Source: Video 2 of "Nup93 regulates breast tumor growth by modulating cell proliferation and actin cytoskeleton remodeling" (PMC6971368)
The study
The authors use siRNA to silence the nucleoporin Nup93 in human breast cancer cells, mainly the triple-negative, claudin-low line MDA-MB-231, and test what this does to the cells, including how they move in a 3D matrix.

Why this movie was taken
It is a representative recording from the 3D invasion assay. MDA-MB-231 cells with NUP93 knockdown were stained with a fluorescent membrane dye (Vybrant; shown red), suspended in fibrin gel in the 200 µm thick channel of a microfluidic device, incubated for 24 h, then imaged live by confocal microscopy. A companion movie shows MDA-MB-231 cells without the knockdown. Single panel: a 3D view in a gridded bounding box, with cell paths tracked in Imaris; the colour bar at lower right, marked Time, runs from blue to white. Scale bar 150 µm. The caption says 10 h; with 21 frames this would be about 30 min per frame (inferred). The printed clock advances to only 20 s and seems uncalibrated.

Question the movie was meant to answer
Do NUP93-silenced cells move through the 3D matrix over the recording, and if so how far and in what way?

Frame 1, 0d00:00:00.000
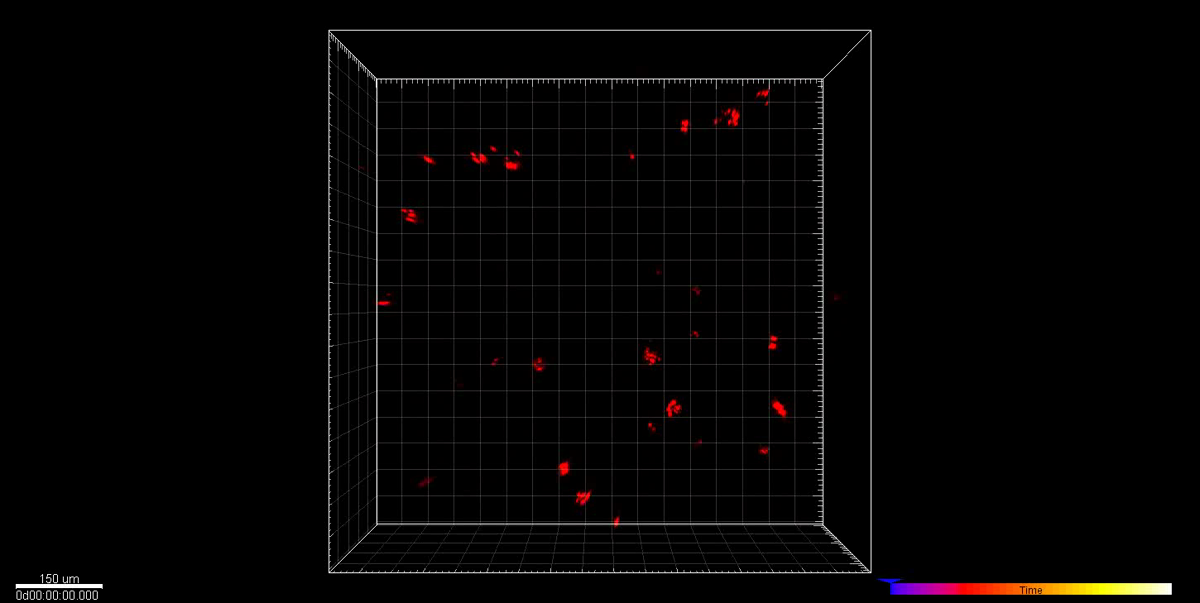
These are MDA-MB-231 breast cancer cells embedded in fibrin, a mesh of fine fibres they must grip, deform or cut to move. In other work, this mesenchymal, claudin-low line usually invades 3D matrices as single cells: actin pushes out a protrusion, integrins anchor it to fibres, actomyosin pulls the rear forward, and the stiff nucleus often limits passage through small pores. Nup93 is a scaffold nucleoporin at the core of the nuclear pore complex, with additional roles at chromatin (PMC5135769), so silencing it could affect motility through nuclear transport, gene expression or perhaps nuclear mechanics. The recording tests whether depleted cells still travel, and how far; it cannot by itself say which route matters.

After 24 h in the gel, the cells are sparsely dispersed, as some two dozen labelled bodies, singly or in loose groups, across a field roughly 800–900 µm wide. Most have space around them, so neighbours should seldom block their way. The membrane dye is broken into several patches per cell, probably because much of it has been endocytosed into vesicles; thin protrusions could therefore exist unseen, and compact labelling does not prove that a cell is round. Fainter bodies may carry less dye or lie deeper. No tracks have accumulated, so this frame sets starting positions and says nothing yet about movement.

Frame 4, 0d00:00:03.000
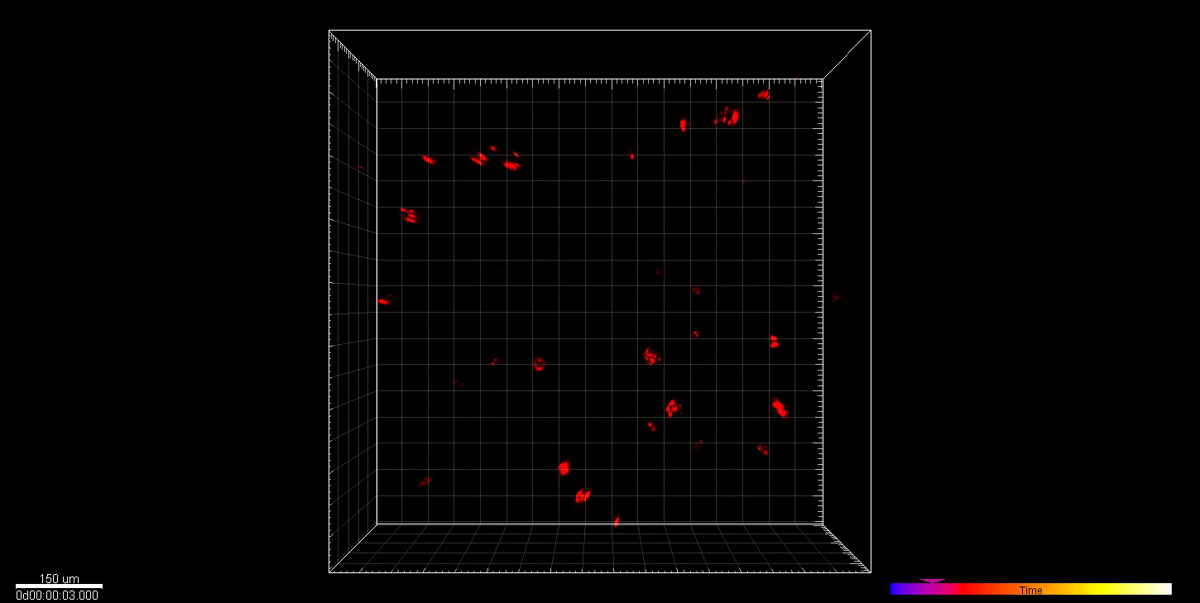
The NUP93-silenced cells hold their places over this first stretch, about 1.5 h if frames are 30 min apart. Nearly every body stays within a few micrometres of its start, well under a cell diameter, and the loose groups neither disperse nor close up. In other 3D gels, motile MDA-MB-231 cells can cover a cell length or more in such a time, so these cells are probably not translocating, though slow or pausing migrators could look the same this early.

Their interiors are not frozen. Dye patches change shape and arrangement within several cells, notably in the group of neighbours near the upper edge, where patches become more elongated. This probably reflects vesicle transport along microtubules, with small shape changes or rotation also possible. So at least these cells seem active without gaining ground. What holds them, such as weak protrusion, poor grip or a nucleus that cannot pass, cannot be read from this dye.

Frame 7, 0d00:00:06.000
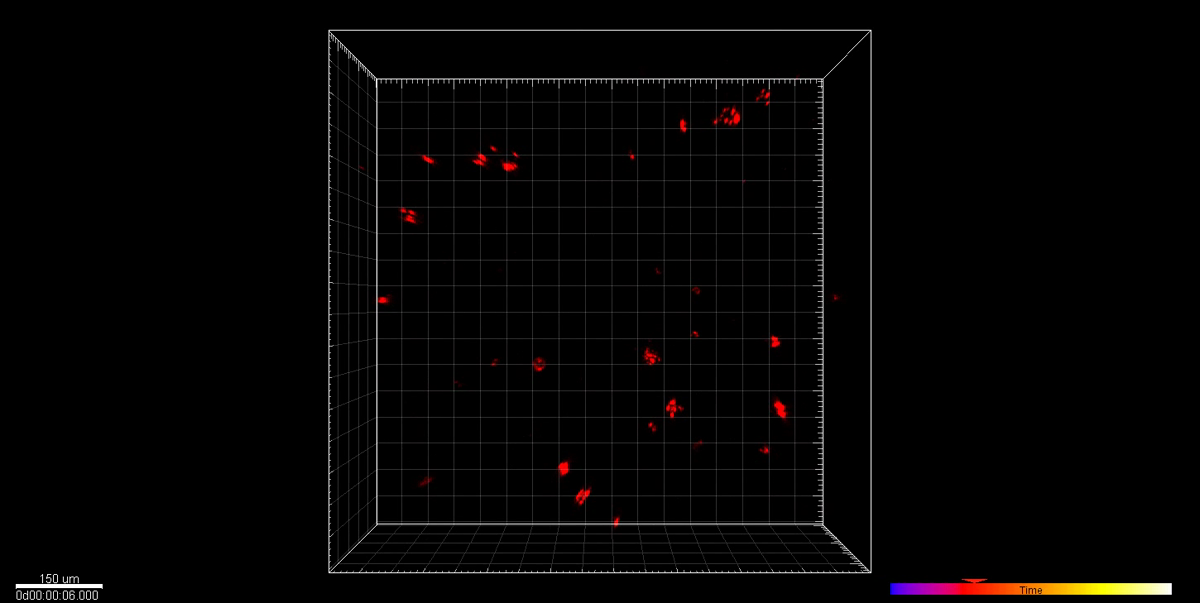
The NUP93-silenced cells still hold their places: after roughly 3 h, if frames are 30 min apart, their centres remain within a few micrometres of where they began and the groups keep their spacing. A short pause now looks less likely as the explanation, because nearly the whole population stays put. Many cells also keep almost the same dye pattern, so internal rearrangement is the behaviour of a minority.

The clearest change is in the cell at the far upper right. Its dye patches, drawn together a frame earlier, open within one frame into a looser cluster 20–30 µm across, with one patch set off to the side, and stay that way. A similar outlying patch was present at the start and had merged with the rest, so this is a back-and-forth rearrangement. The cell may be extending and withdrawing a process that carries vesicles, or its endosomes may simply be redistributing; its body does not follow. In the upper-left group, the elongated patches shorten again, arguing against steady polarization there. One cell further down keeps its dye in a ring around a dark centre, probably vesicles around the nucleus, with no sign of its contents shifting toward a leading side.

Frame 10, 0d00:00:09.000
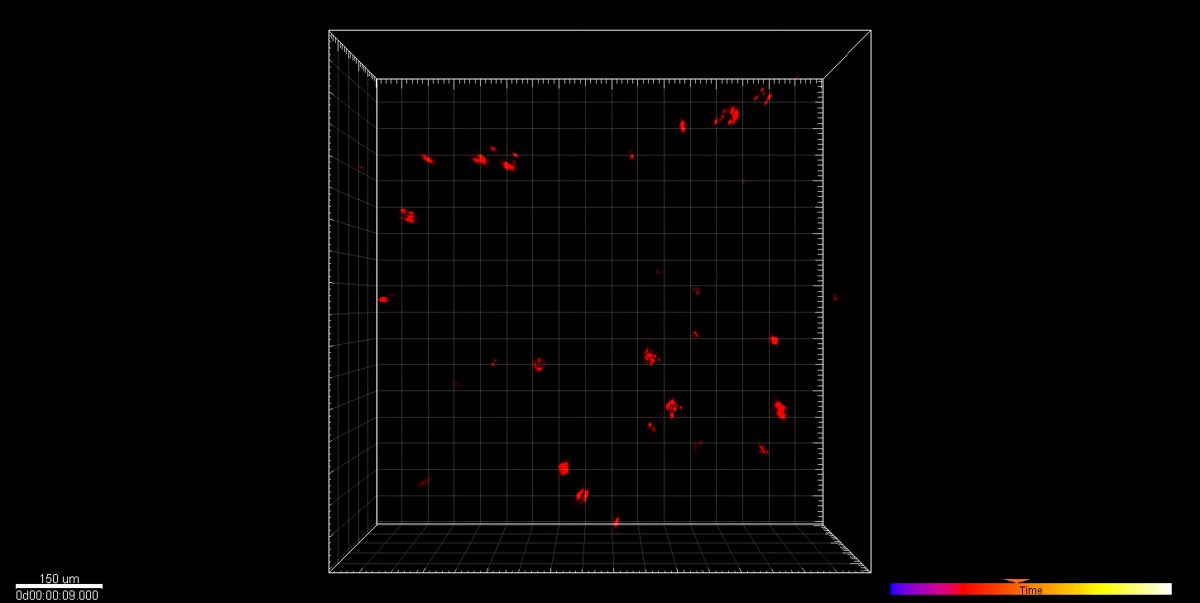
The NUP93-silenced cells still do not travel, and only a minority keep rearranging their contents. After about 4.5 h, if frames are 30 min apart, bodies across the field remain within a few micrometres of their starting places, and the loose groups keep their spacing. Migrators that merely pause should not all pause for so long, so a sustained lack of translocation is now the better reading, although only comparison with unsilenced cells can tie it to loss of Nup93.

The steadiest change is in the large cluster near the upper right, where scattered patches gather over successive frames into a denser mass on one side, leaving a few small ones behind. Vesicles may be collecting near the cell centre, or a cell may be drawing in an extension; the cluster as a whole does not advance. Its neighbour at the far upper right does the opposite, its patches spreading to about 30 µm apart around nearly the same centre. In the cell near the right edge, two separate patches fuse into one compact spot. The ring-shaped cell keeps its symmetry. None of these looks like a cell committing to a front and rear.

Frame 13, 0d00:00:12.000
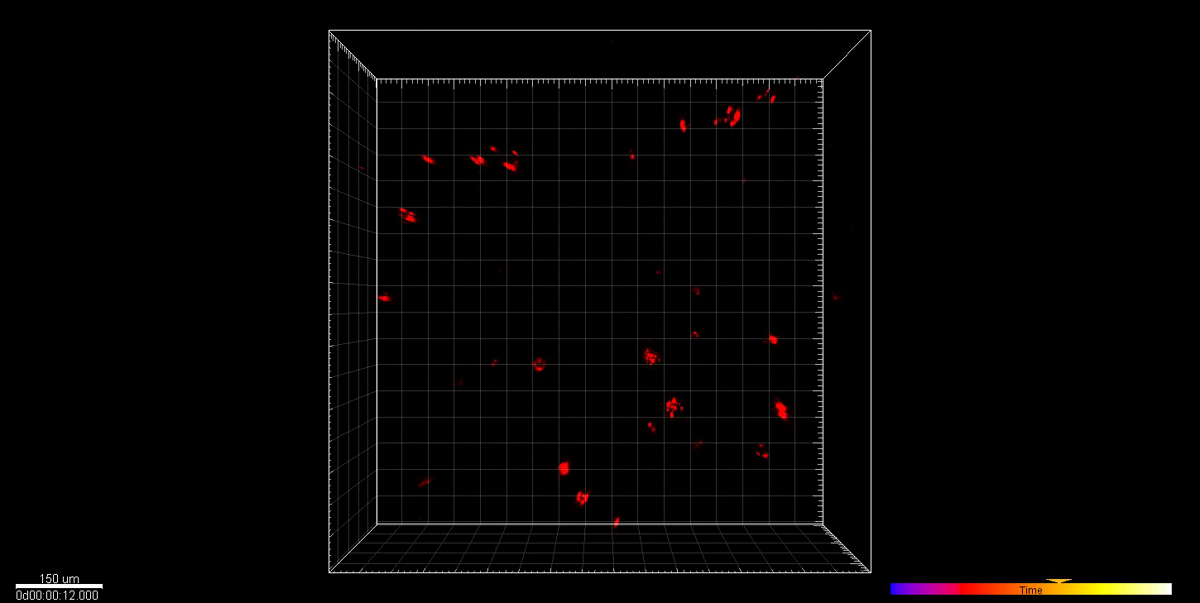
The NUP93-silenced cells still do not migrate, while a few reorganise internally. After about 6 h, if frames are 30 min apart, most remain within a few micrometres of their starting places, making a delayed start to invasion less likely.

Near the lower edge, one cell's two parallel bars of dye become a ring around a dark centre, with only a few micrometres of displacement. Vesicles have probably redistributed around the nucleus, or the cell has rotated so that the same arrangement is seen from another angle. The cell near the lower right separates its compact patches step by step into three spots spread over about 20 µm, around nearly the same centre. Spreading or outward vesicle transport could do this, but the body gains no ground.

The dense mass in the large upper-right cluster opens again into separate patches, so the earlier gathering was reversible and not a sustained retraction. These few cells are therefore still changing shape or moving vesicles, without a lasting front-rear axis, whereas many others keep the same dye pattern and give no sign of activity either way.

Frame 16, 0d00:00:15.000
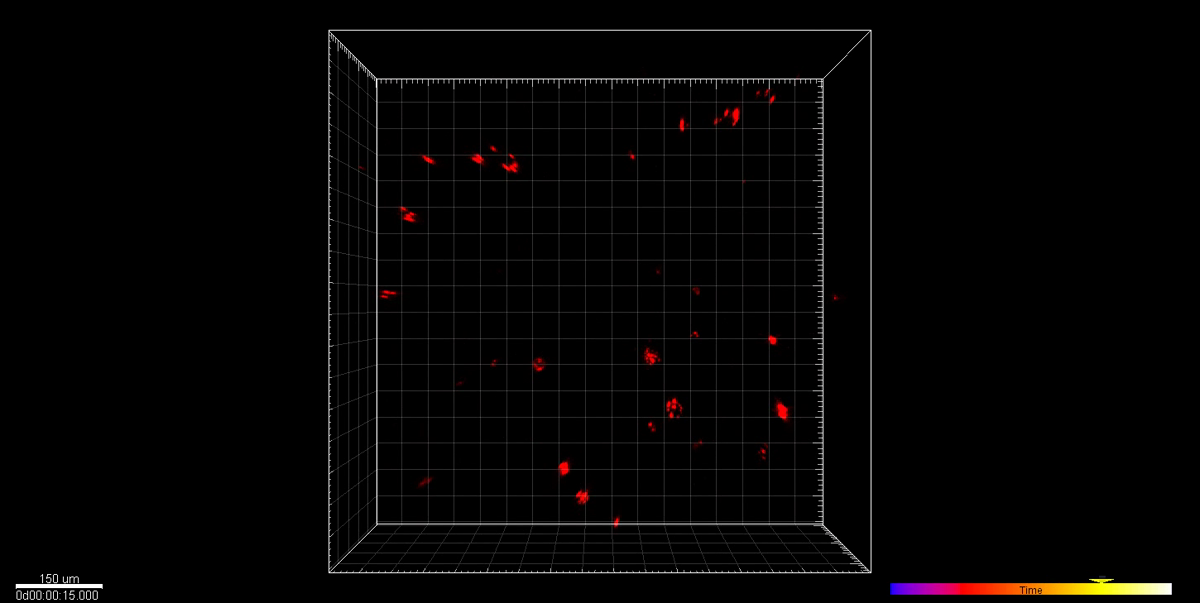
The NUP93-silenced population still does not migrate. After about 7.5 h, if frames are 30 min apart, nearly every cell sits within a few micrometres of its start, and the ring-shaped and speckled cells barely change.

The exception is the cell at the left edge. After holding still, within the last frame step it splits its compact patch into two parallel bars and shifts inward by roughly 10 µm, about half a cell diameter. This could be a first forward step, with the body pulled along a fibre, but rotation or a cut-off part of the cell coming into view could also do it, since its label had been abutting the imaging boundary; only continued advance would show migration.

The lower-right cell loses about a third of its labelled signal in one frame step as its three spots become a chain of smaller ones nearly 30 µm long, then a tighter group. It may be stretching, turning, moving in depth or fragmenting; its centre stays put. The rightmost cell of the upper-left group builds a curved arm of dye on one side, probably vesicles moving outward or a local extension. The ring near the lower edge closes into a compact mass, then loosens, so that arrangement was also temporary.

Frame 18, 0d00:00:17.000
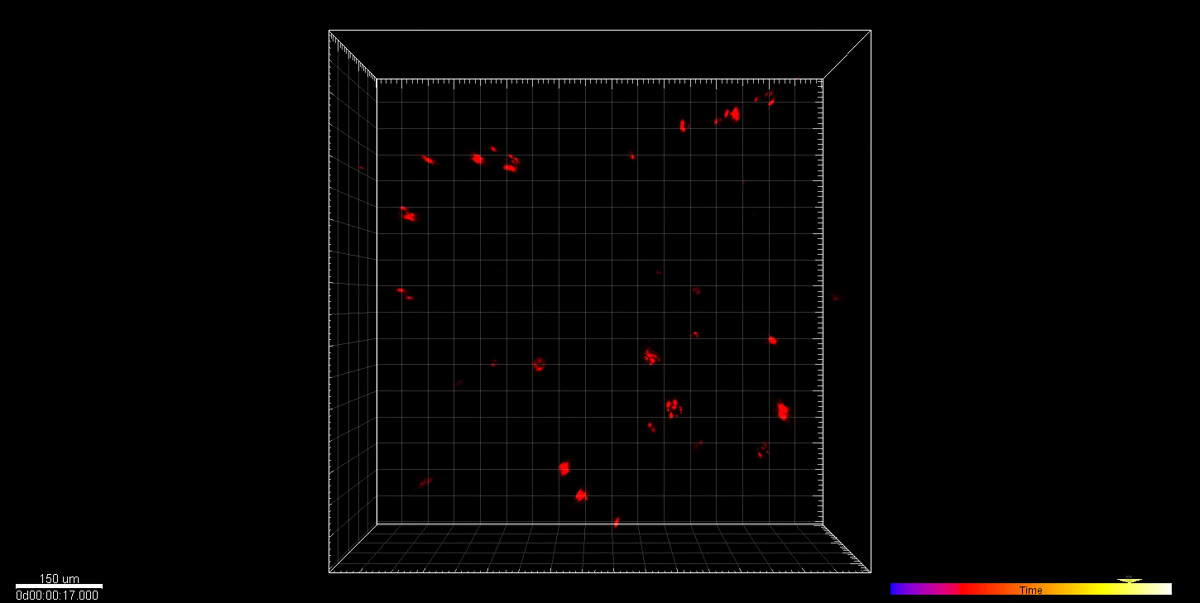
The cell at the left edge moves inward beyond a cell diameter, the first in this NUP93-silenced population to do so. It creeps about 4 µm, then jumps roughly 25 µm in the next frame step, about an hour in all if frames are 30 min apart. A shift this large favours real displacement over rotation or a cut-off part coming into view. Its label thins to two small patches about 20 µm apart, set obliquely to its path, and about a third of the signal drops out, so part of the cell may be unseen and its centre is less certain. It has probably stretched or redistributed its vesicles. The abrupt jump could mean sudden release from adhesion or confinement, perhaps pulled by actomyosin, but fibres, nucleus and adhesions are unseen, and one step does not establish persistent travel.

Its neighbours stay within a few micrometres, so this is one cell's behaviour and not local gel drift. In the upper-left group, the curved arm breaks into separate patches, and the loose patches near the lower edge gather into a compact mass; neither cell follows with its body.

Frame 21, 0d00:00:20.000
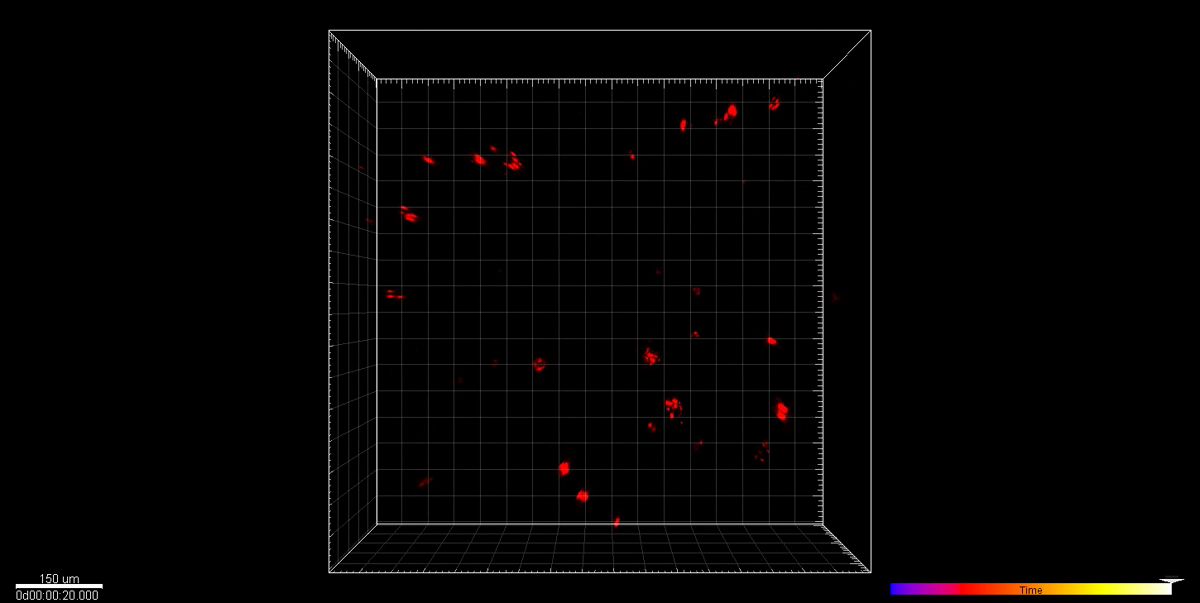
The NUP93-silenced population ends the recording, 10 h by the caption, almost where it began: a minority of cells still rearrange, and nearly all have failed to invade. The left-edge cell does not continue inward; it slips back about 15–20 µm, most of it in the first frame step and then a few micrometres per step, with its label now in three patches, two in line and one beside them. It probably recoiled from a stretched state or lost its forward grip, so its inward jump was an excursion and not sustained migration.

The far upper-right cell draws its scattered patches, including the outlying one, into a ring about 20 µm across around a dark centre. This fits a retracted extension or vesicles gathering around the nucleus; its labelled centre shifts about 15 µm, mostly in one frame step as the trailing patch rejoins the others. In the large cluster beside it, separate patches condense into one dense mass with a small tail. The lower-right cell disperses further into small, faint spots without leaving.

Rearrangement without lasting travel could reflect a defect in polarity, traction or nuclear passage, and the cells that never change could simply be quiescent or unhealthy. These images cannot distinguish them, and linking the stillness to Nup93 needs unsilenced cells for comparison.

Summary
To invade fibrin, MDA-MB-231 cells must keep a protruding front, grip fibres, pull up the rear and bring the nucleus through the mesh. Across this 10 h recording (0–20 s on the uncalibrated clock), almost none of the NUP93-silenced cells visibly completed that cycle. From 0 to 12 s (about 6 h), nearly all stayed within a few micrometres of their starts. In roughly ten of two dozen bodies, membrane-dye patches, probably endocytic vesicles, gathered, spread or formed rings; the rest kept nearly the same pattern throughout. Between 14 and 17 s, the left-edge cell shifted inward, ending in an abrupt jump; it then slipped partly back, finishing about 20 µm from its start. By 20 s the far upper-right cell had gathered its patches into a ring centred about 25 µm from its start, mostly through one late step, to which patch redistribution may contribute. The large upper-right cluster compacted, and the lower-right cell dispersed into fainter spots.

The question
Most NUP93-silenced cells do not visibly travel. Of 24 labelled bodies followed from 0 to 20 s, 22 end within 10 µm of their starts, with a median of about 2 µm, and there is no common drift. Two shift about one cell diameter: the left-edge cell (14, 15, 17 and 20 s), in a jump with partial recoil, and the far upper-right cell (0, 17, 19 and 20 s), with shape change. Neither shows persistent migration. In the companion movie without the knockdown, measured the same way, bodies end a median of about 10 µm from their starts and roughly half or more of 21 exceed 10 µm, so the stillness here is not simply how this line behaves in the assay. That fits reduced movement after silencing, but it is one movie per condition and cannot replace replicates. The answer is clear for lateral movement and only partial overall: movement in depth is poorly seen, no tracks are drawn in these frames, and timing is inferred.

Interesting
First, many silenced cells are still inside as well as in place, and the lower-right cell goes from compact patches to three spots by 12 s and smaller, dimmer spots from 14 s. It could be spreading and redistributing vesicles, moving in depth, or fragmenting and dying; poor viability or quiescence could then be one cause of immobility. Confidence in death is low; a live caspase-3/7 reporter and a dead-cell dye would test it.

Second, the left-edge cell's jump and recoil could mean it can generate force but cannot secure a new position, because of weak adhesion or a nucleus held in a pore. Confidence is low from one cell at the field edge, part of whose label dropped out during the jump. Fast imaging of labelled fibrin, nucleus and F-actin, with traction measurements, would separate these.

Third, in a minority of cells, dye patches form rings, bars and clusters, often reversibly, around nearly fixed centres. This could be vesicle transport without stable polarity, or whole-cell rotation. The rearrangement is certain, its cause is not; nuclear and Golgi markers would show rotation, and nocodazole would test microtubule dependence.

